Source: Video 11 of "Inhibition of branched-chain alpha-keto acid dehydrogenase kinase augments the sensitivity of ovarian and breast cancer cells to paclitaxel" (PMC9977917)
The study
The authors test whether blocking BCKDK, a mitochondrial kinase that restrains the breakdown of branched-chain amino acids, changes how ovarian and breast cancer cells respond to paclitaxel, a drug that disrupts the mitotic spindle.

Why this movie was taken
It is one of a set of example videos used to classify the behaviour of individual cells under the drugs. It shows MDA-MB-468 human breast cancer cells, chosen because they are flat in interphase, so that rounding in mitosis is easy to see. They were treated with the BCKDK inhibitor DCBC (100 µM per methods) and paclitaxel (9.5 nM). Per methods, DCBC was given for 48 h, then paclitaxel was added and images taken every 17 min for 24 h; this clip's start and end times are not given. One second of video is stated to be 8.5 min of real time. Single panel, greyscale, no fluorescent marker described; no scale bar or clock visible in the frames supplied.

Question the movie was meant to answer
How do individual cells behave, in shape and division, when exposed to both drugs?

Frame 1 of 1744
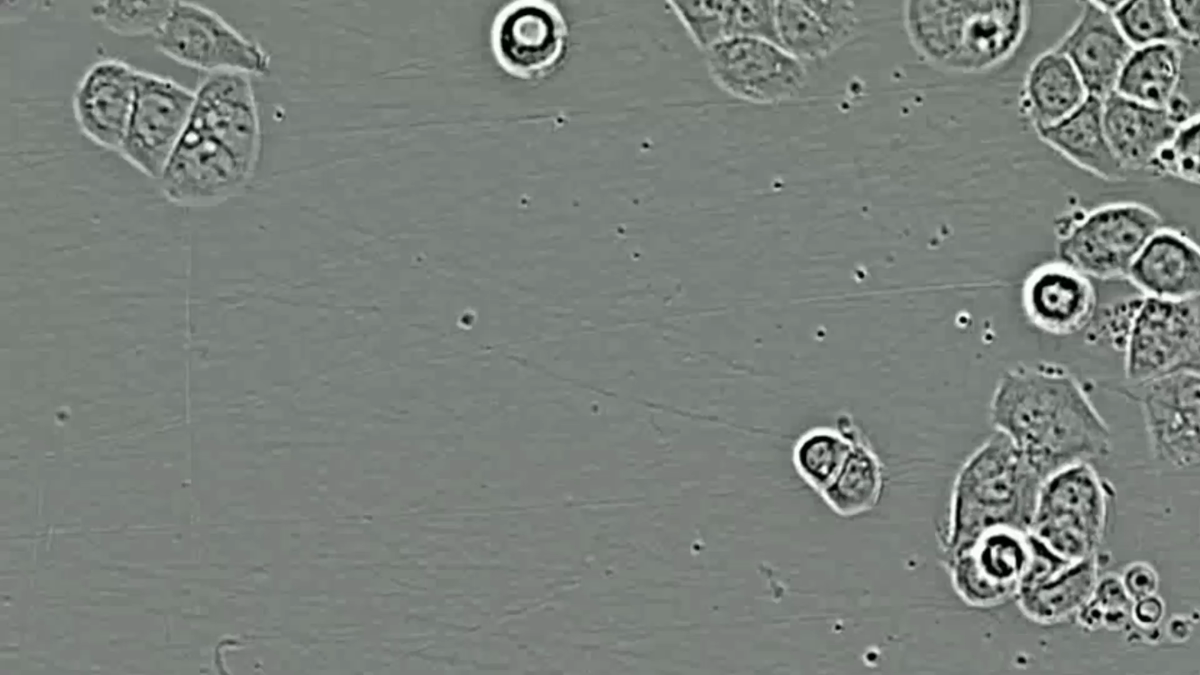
These MDA-MB-468 breast cancer cells normally spread flat on the dish in interphase, then release much of their adhesion and stiffen their actomyosin cortex to round up for mitosis. Once the spindle has attached every chromosome, the checkpoint is satisfied, and the cell divides and its daughters spread again. Paclitaxel stabilises microtubules. In other cancer cells, low nanomolar doses distort spindles, so mitosis may be prolonged and end in death, slippage without division, or uneven or multipolar division. DCBC blocks BCKDK, which normally phosphorylates and inhibits the branched-chain ketoacid dehydrogenase complex, so it should speed branched-chain amino acid breakdown. The movie probes what the cells do under both drugs, but without single-drug controls it cannot separate their contributions.

Most cells are in interphase now, adhering in flat islands with visible cell-cell borders and granular interiors. At least three cells are rounded and strongly refractile: one isolated, one beside the right-hand island and one on the lower island. They may be in mitosis, but dying or detached cells look similar, and only their later behaviour will tell. Small spheres beside the lower island are probably fragments of cells that died earlier. A large, broad cell at the upper edge holds vacuole-like bodies; it could have failed an earlier division, though its ploidy is not visible.

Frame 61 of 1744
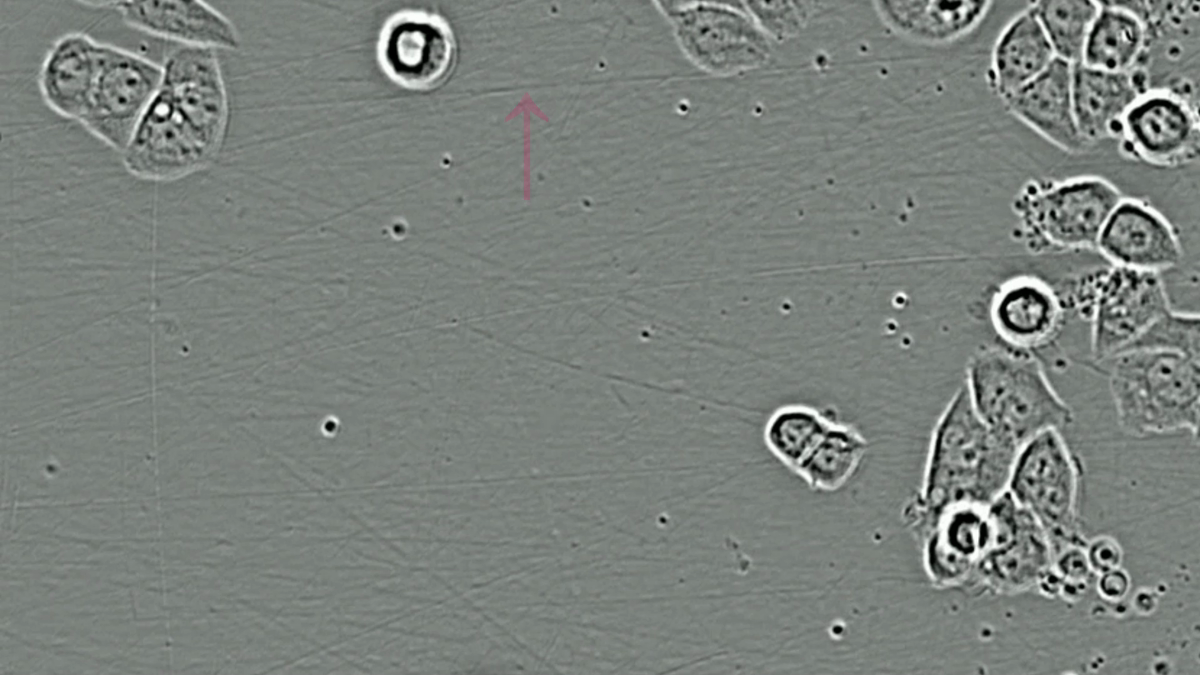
The rounded cells stay rounded, and none has visibly divided, spread or fragmented. The isolated one, which the authors' arrow picks out, and the one beside the right-hand island have each moved relative to their surroundings, even after allowing for a shift of the whole field, while the flat islands have largely held their places. That fits weak adhesion, as in mitotic cells that have dismantled most of their focal adhesions, but a dying or detached cell would drift too. The interval is probably only one 17-minute imaging step, so persistent rounding does not yet imply a paclitaxel-induced mitotic delay.

The interphase cells are still motile: in the lower island, neighbours have changed shape and rearranged beneath the rounded cell, and the isolated pair has altered its outline. The pair's small size and close contact suggest recently divided daughters, though that division was not seen. A refractile cell in the upper right island was partly outside the field before, so its rounding may not be new.

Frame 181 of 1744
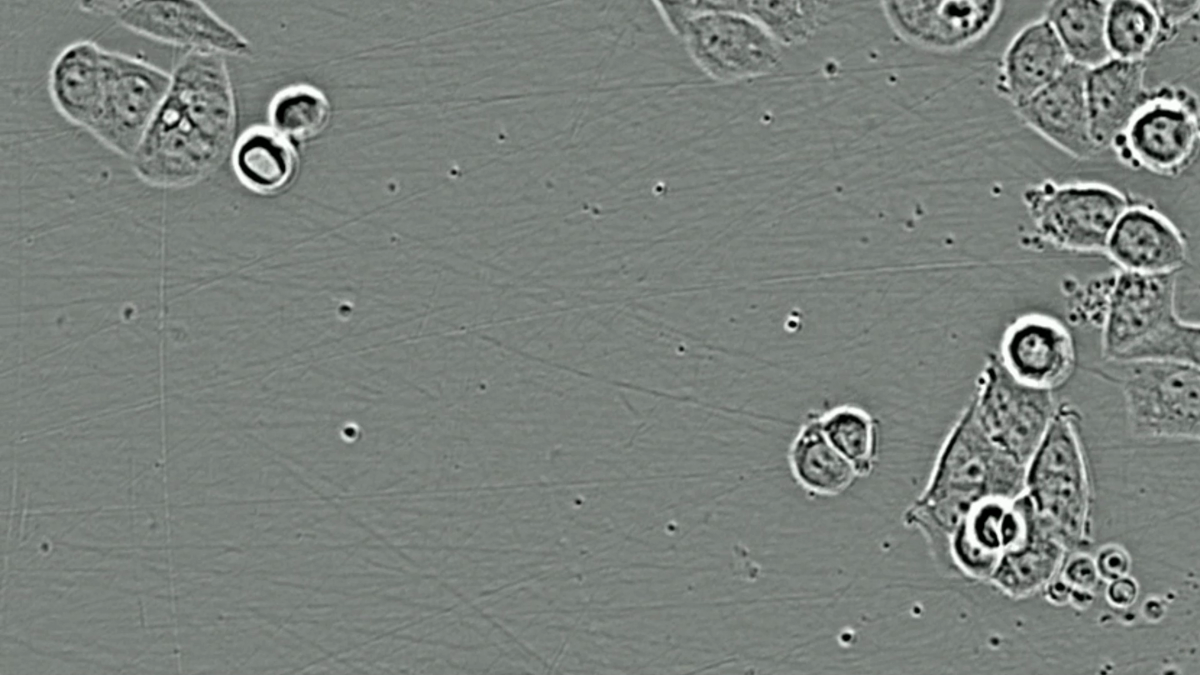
The isolated rounded cell was probably in mitosis, and it now appears to have divided. It first drifted, still whole, toward the left-hand island, then within about one further imaging step was replaced by two smaller round cells in contact. Together they hold roughly the parent's volume, which favours cytokinesis over a chance meeting with a floating cell. If so, despite both drugs this cell satisfied or overrode the spindle checkpoint and built a working contractile ring. The division looks unequal in one respect: a smooth, bright body that already lay inside the round parent is now in one daughter, while its slightly smaller sister is granular. A mid-mitotic cell should hold no intact nucleus, so this may be a vacuole or other inclusion. If it is a nucleus, the parent was not in mid-mitosis, and two clinging rounded cells coming apart would be the alternative. Chromosomes are not resolved, so the daughters could be aneuploid, as low-dose paclitaxel causes in other cancer cells. Neither has flattened, so their fate is open, and mitotic entry was missed.

The other rounded cells have not divided. The one beside the right-hand island has moved against the tip of the lower island, so it is still loosely attached. The small pair turns and reshapes while keeping its shared border, so those cells remain motile and adherent to each other.

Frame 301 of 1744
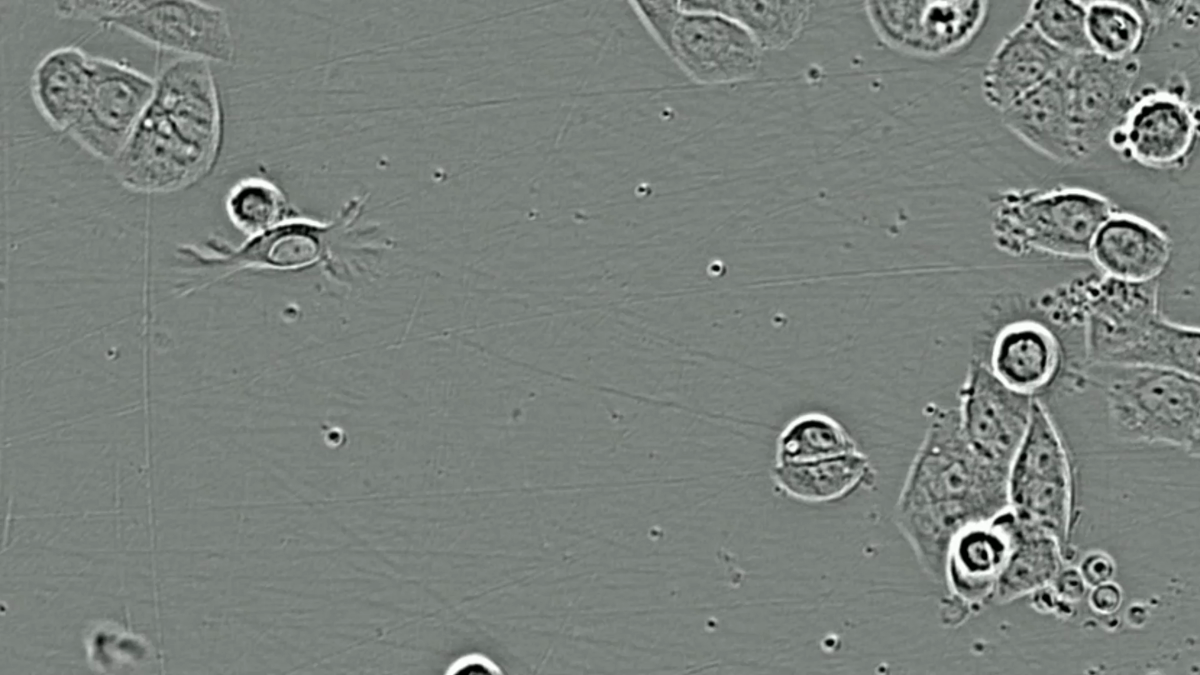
One daughter of the isolated division is leaving its round shape and spreading. Both daughters were still round one imaging step ago. Now one has flattened into a spindle-shaped cell with frayed, fan-like protrusions at both ends, while its sister stays round against it. Mitotic exit lowers Cdk1 activity, which normally lets focal adhesions re-form and the stiff cortex relax, while actin-driven protrusion pushes the edge out. The oval inside could be its nucleus, since no other nuclear outline is visible, but a bright body of similar size was already in the round parent and passed to this daughter alone. An inherited vacuole is therefore possible, and the oval is not firm evidence of nuclear re-formation. Spreading shows a living, adherent cell but says nothing about its chromosome content. The sister may be slower or compromised.

The rounded cell at the tip of the lower island now has a faint radial fringe and nucleolus-like spots inside. It may be re-spreading undivided, which would fit slippage only if it had been mitotic; retraction fibres or a non-mitotic rounded cell are alternatives. The rounded cell lower in that island remains unresolved, while the small pair keeps turning together and has broadened slightly.

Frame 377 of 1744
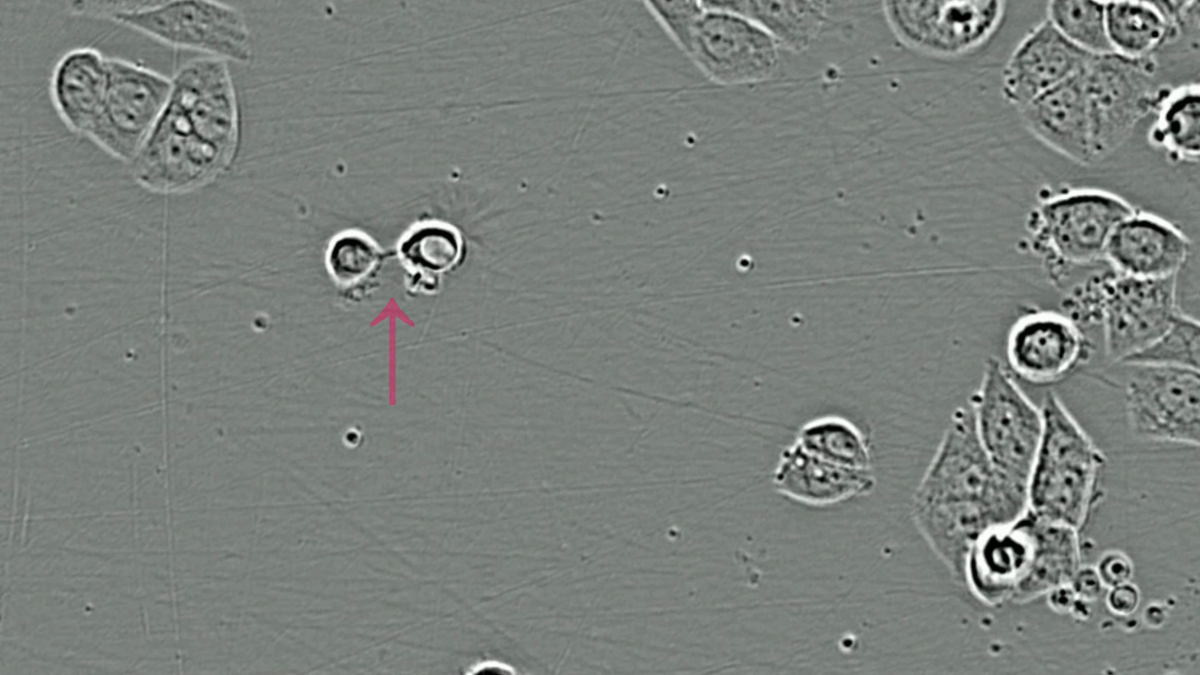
The daughters of the isolated division have pulled apart, but a thin strand, marked by the authors' arrow, still joins them. It is probably the intercellular bridge left by cytokinesis, which usually persists until ESCRT-III cuts it at abscission, and it strengthens the case that they are sisters. A stretched membrane tether is possible, and any trapped chromatin would be invisible here.

The spreading I described was not sustained: within one imaging step that daughter has retracted and rounded again, keeping its oval nucleus-like outline, a faint fringe and small protrusions at its edge. Both cells have also moved away from the left-hand island, so their adhesion is probably weak and turning over quickly. This could be normal post-mitotic motility, pulling on the bridge, or early distress; neither is clearly fragmenting.

The rounded cell near the lower island's tip still has nucleolus-like spots, which argues against mid-mitosis, but it has not flattened. The cell lower in that island remains rounded, while its flat neighbours keep reshaping.

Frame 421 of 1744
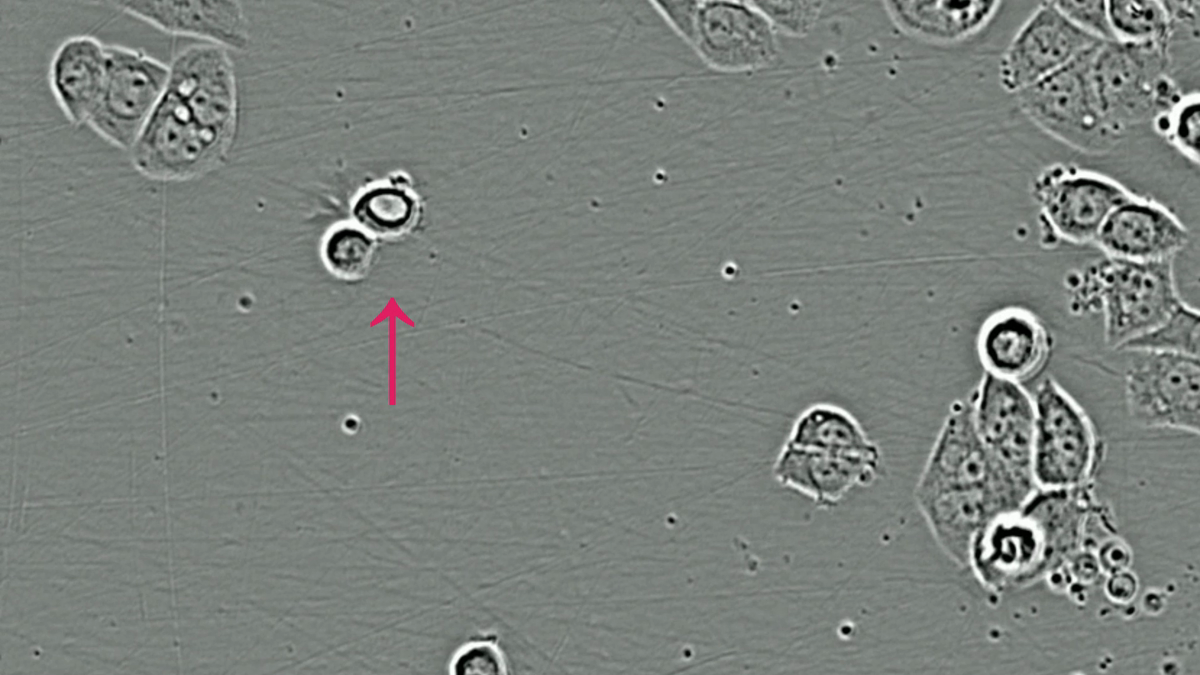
The two daughters have come back together within about one imaging step. The larger one made most of the journey, while its smaller sister nearly kept its place on the dish. If the strand was an intercellular bridge, its tension could have pulled the weakly attached daughter back; active migration would give the same result. With the cells touching, the strand is no longer visible, so abscission cannot be judged. The larger daughter keeps its oval, nucleus-like outline and small edge protrusions, and a fan of fine processes beside the pair now points toward the left-hand island. These are probably protrusions or retraction fibres, so adhesion is still turning over without producing stable spreading.

The loose rounded cell has moved onto the tip of the lower island and is rounder and more refractile, and its internal spots are less distinct. That weakens my argument from those spots against mitosis, though death or detachment remain possible. The small pair has turned again, its shared border intact.

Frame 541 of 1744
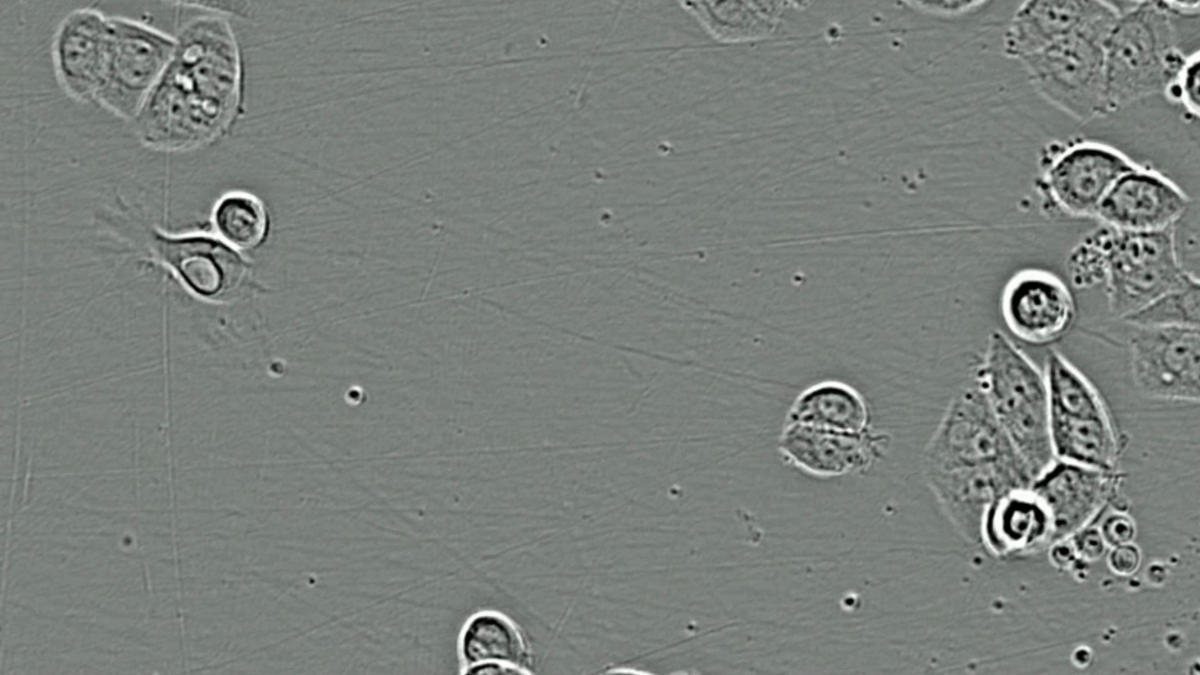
The larger daughter has spread again, showing that its earlier retraction was reversible and that it can still build adhesions. For one imaging step both daughters stayed round while the pair swung around and moved toward the left-hand island. By the next, the larger one had flattened, with an oval nucleus-like outline inside, a long branched protrusion on its outer side and finer processes around it. Actin-driven protrusion is probably outpacing cortical contraction again, and these repeated attempts argue against death so far. They do not show that its chromosomes are correct.

Its sister remains round and moves with it, so it may be carried by contact or by a surviving bridge. Slow re-adhesion or damage could explain the difference between them.

The loose rounded cell has come off the lower island's tip, still intact, undivided and dark-spotted inside, so weak adhesion persists but arrest remains unproven. The small pair has turned again and kept its border.

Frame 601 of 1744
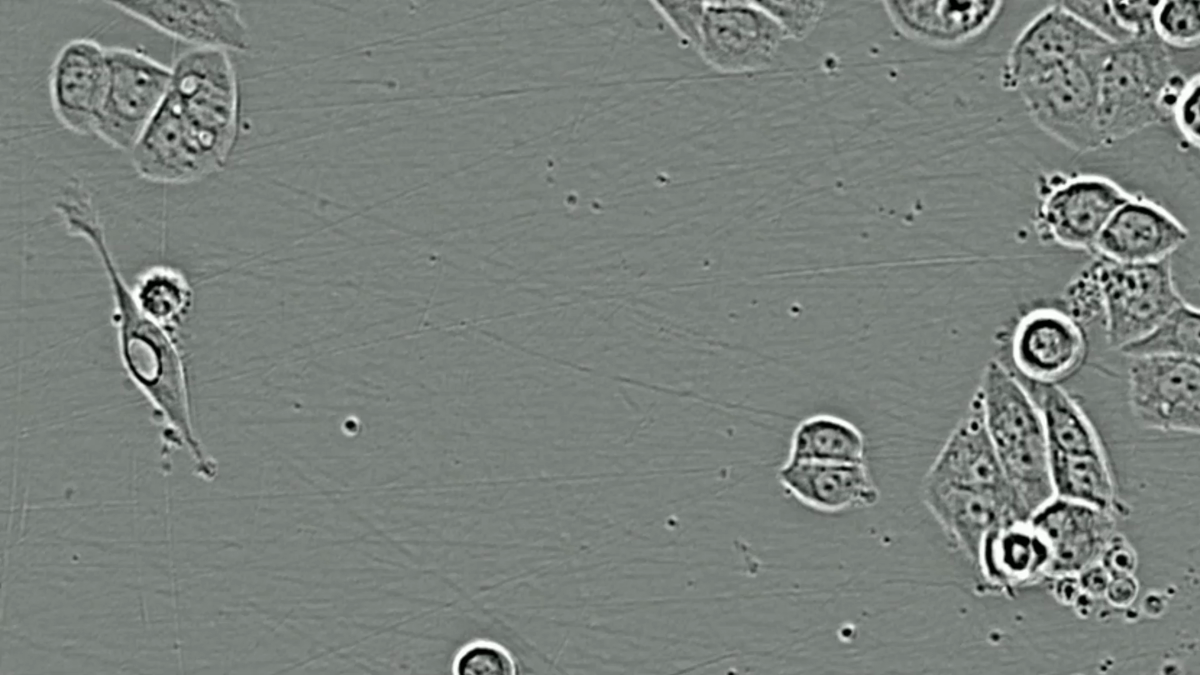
The larger daughter has gone from spreading to polarising, the organisation of a migrating interphase cell. In about one imaging step it has drawn into a spindle, with a long process ending in a frayed tip toward the left-hand island and a shorter, knobbed process opposite, its nucleus-like oval between them. Actin protrusion with new adhesions probably pulls the leading end out, while microtubules usually support such a long axis. If so, its paclitaxel-exposed microtubules still allow interphase polarity, though they are not visible here.

Its sister has been carried along, still round, but its smooth outline has become ragged and its interior darker and more granular. That could be blebbing at the start of death, or small protrusions from a late attempt to spread. The daughters' fates appear to be diverging, possibly through unequal chromosome inheritance.

The loose rounded cell is back against the lower island, undivided, with fine processes at its margin, so it retains some attachment. The small pair remains joined.

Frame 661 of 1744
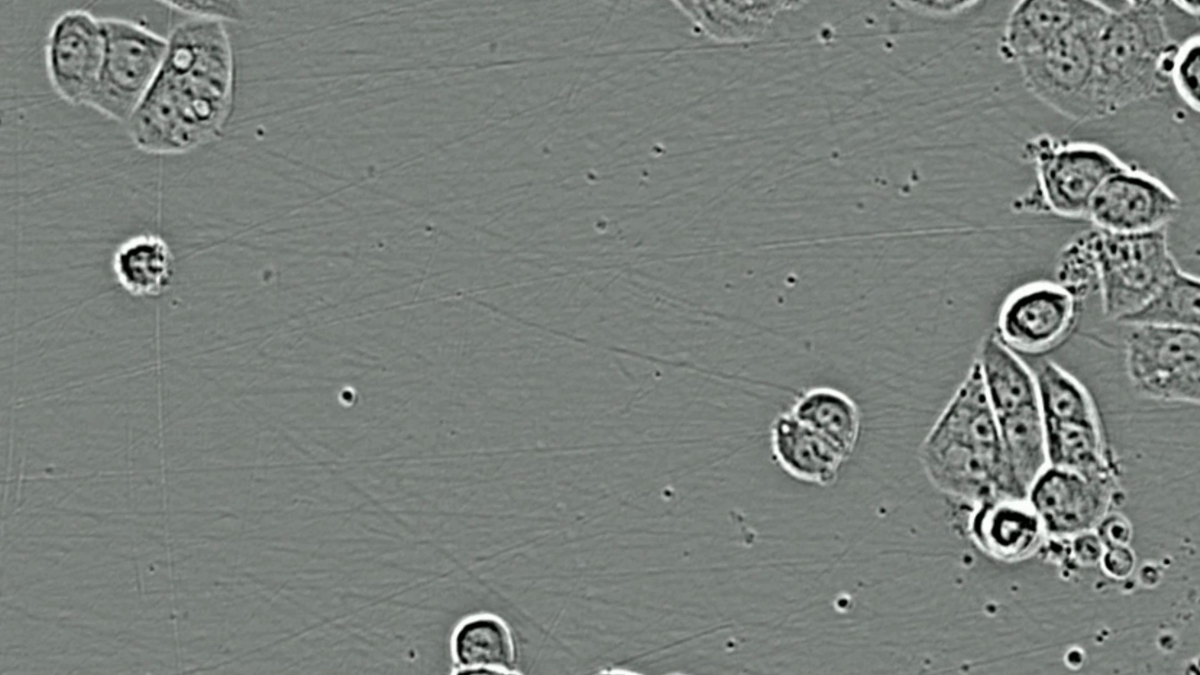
The larger daughter has lost its polarised shape and can no longer be identified: within about one imaging step the spindle and both processes are gone, and only one small, round, ragged cell remains, marked by the authors' arrow. The authors group this clip under 'reversing cytokinesis', which would mean the two daughters merged back into one cell. Size argues against that reading: the survivor is no bigger than the small sister was, and holds only about a third of the original parent's volume. Its ragged rim, place and granular interior also match the sister, and it lacks the larger daughter's bright oval. More probably the larger daughter pulled in its processes, detached and floated out of view, though its departure was not seen. Without a debris trail, lysis in place is less likely. My reading of established migratory polarity now looks too confident, since such adhesions were evidently short-lived. The remaining cell's knobbly margin strengthens the suspicion of blebbing, but death is not proven.

The loose rounded cell has become oval, lodged between the lower and right-hand islands, with a nucleus-like outline and dark spot inside. That again argues against mid-mitosis. The rounded cell lower in that island remains undivided, its flat neighbour has become more domed, and the small pair has turned without separating.

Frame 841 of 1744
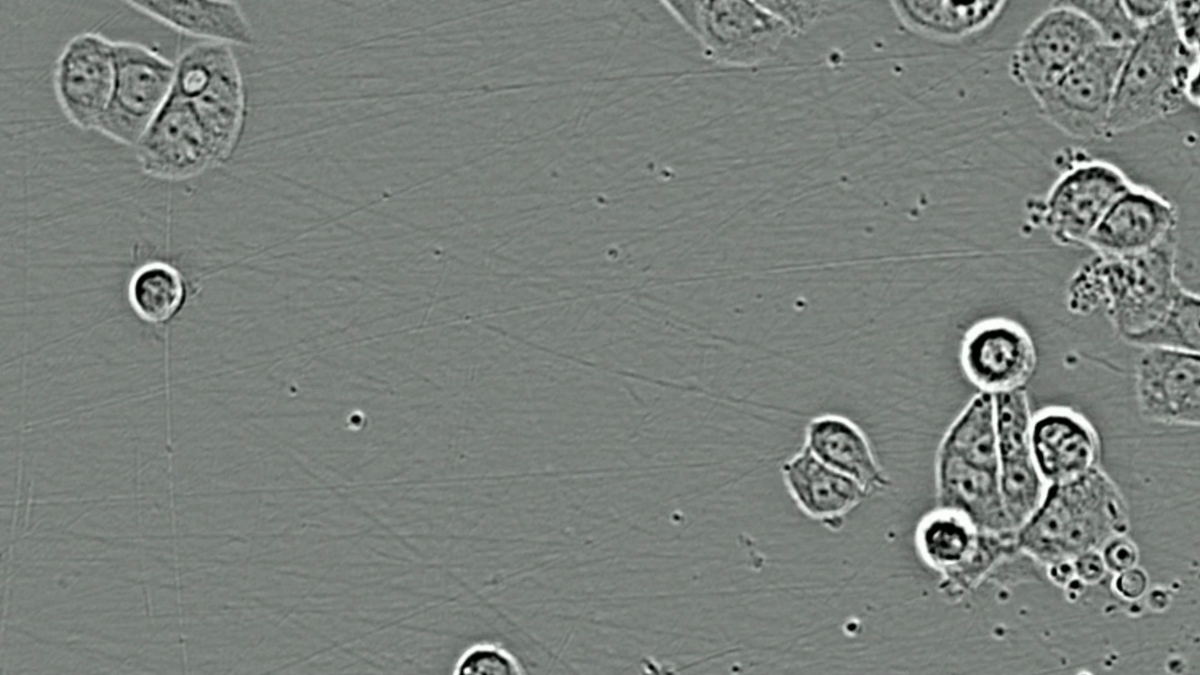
A flat cell in the lower island has become a candidate for mitotic entry, the first whose start we can time. It kept its wedge shape until about one imaging step ago, then drew in and became a refractile dome, as when a cell dismantles adhesions and stiffens its cortex. Distinct structures remain inside, so prophase, or retraction without mitosis, is possible. Its domed neighbour has meanwhile flattened and broadened; if it was mitotic, no division was seen.

The remaining small daughter has lost its ragged margin. It became smooth and refractile within about one step and now has a faint fringe of fine processes. That weakens my suspicion of progressive blebbing, though rounding without spreading could still be distress.

The rounded cell at the lower island's base has moved outward and looks smaller and darker, perhaps from shrinkage or changed overlap with flat cytoplasm. The loose rounded cell left the tip and returned, undivided. The small pair remains joined and has extended a pointed process.

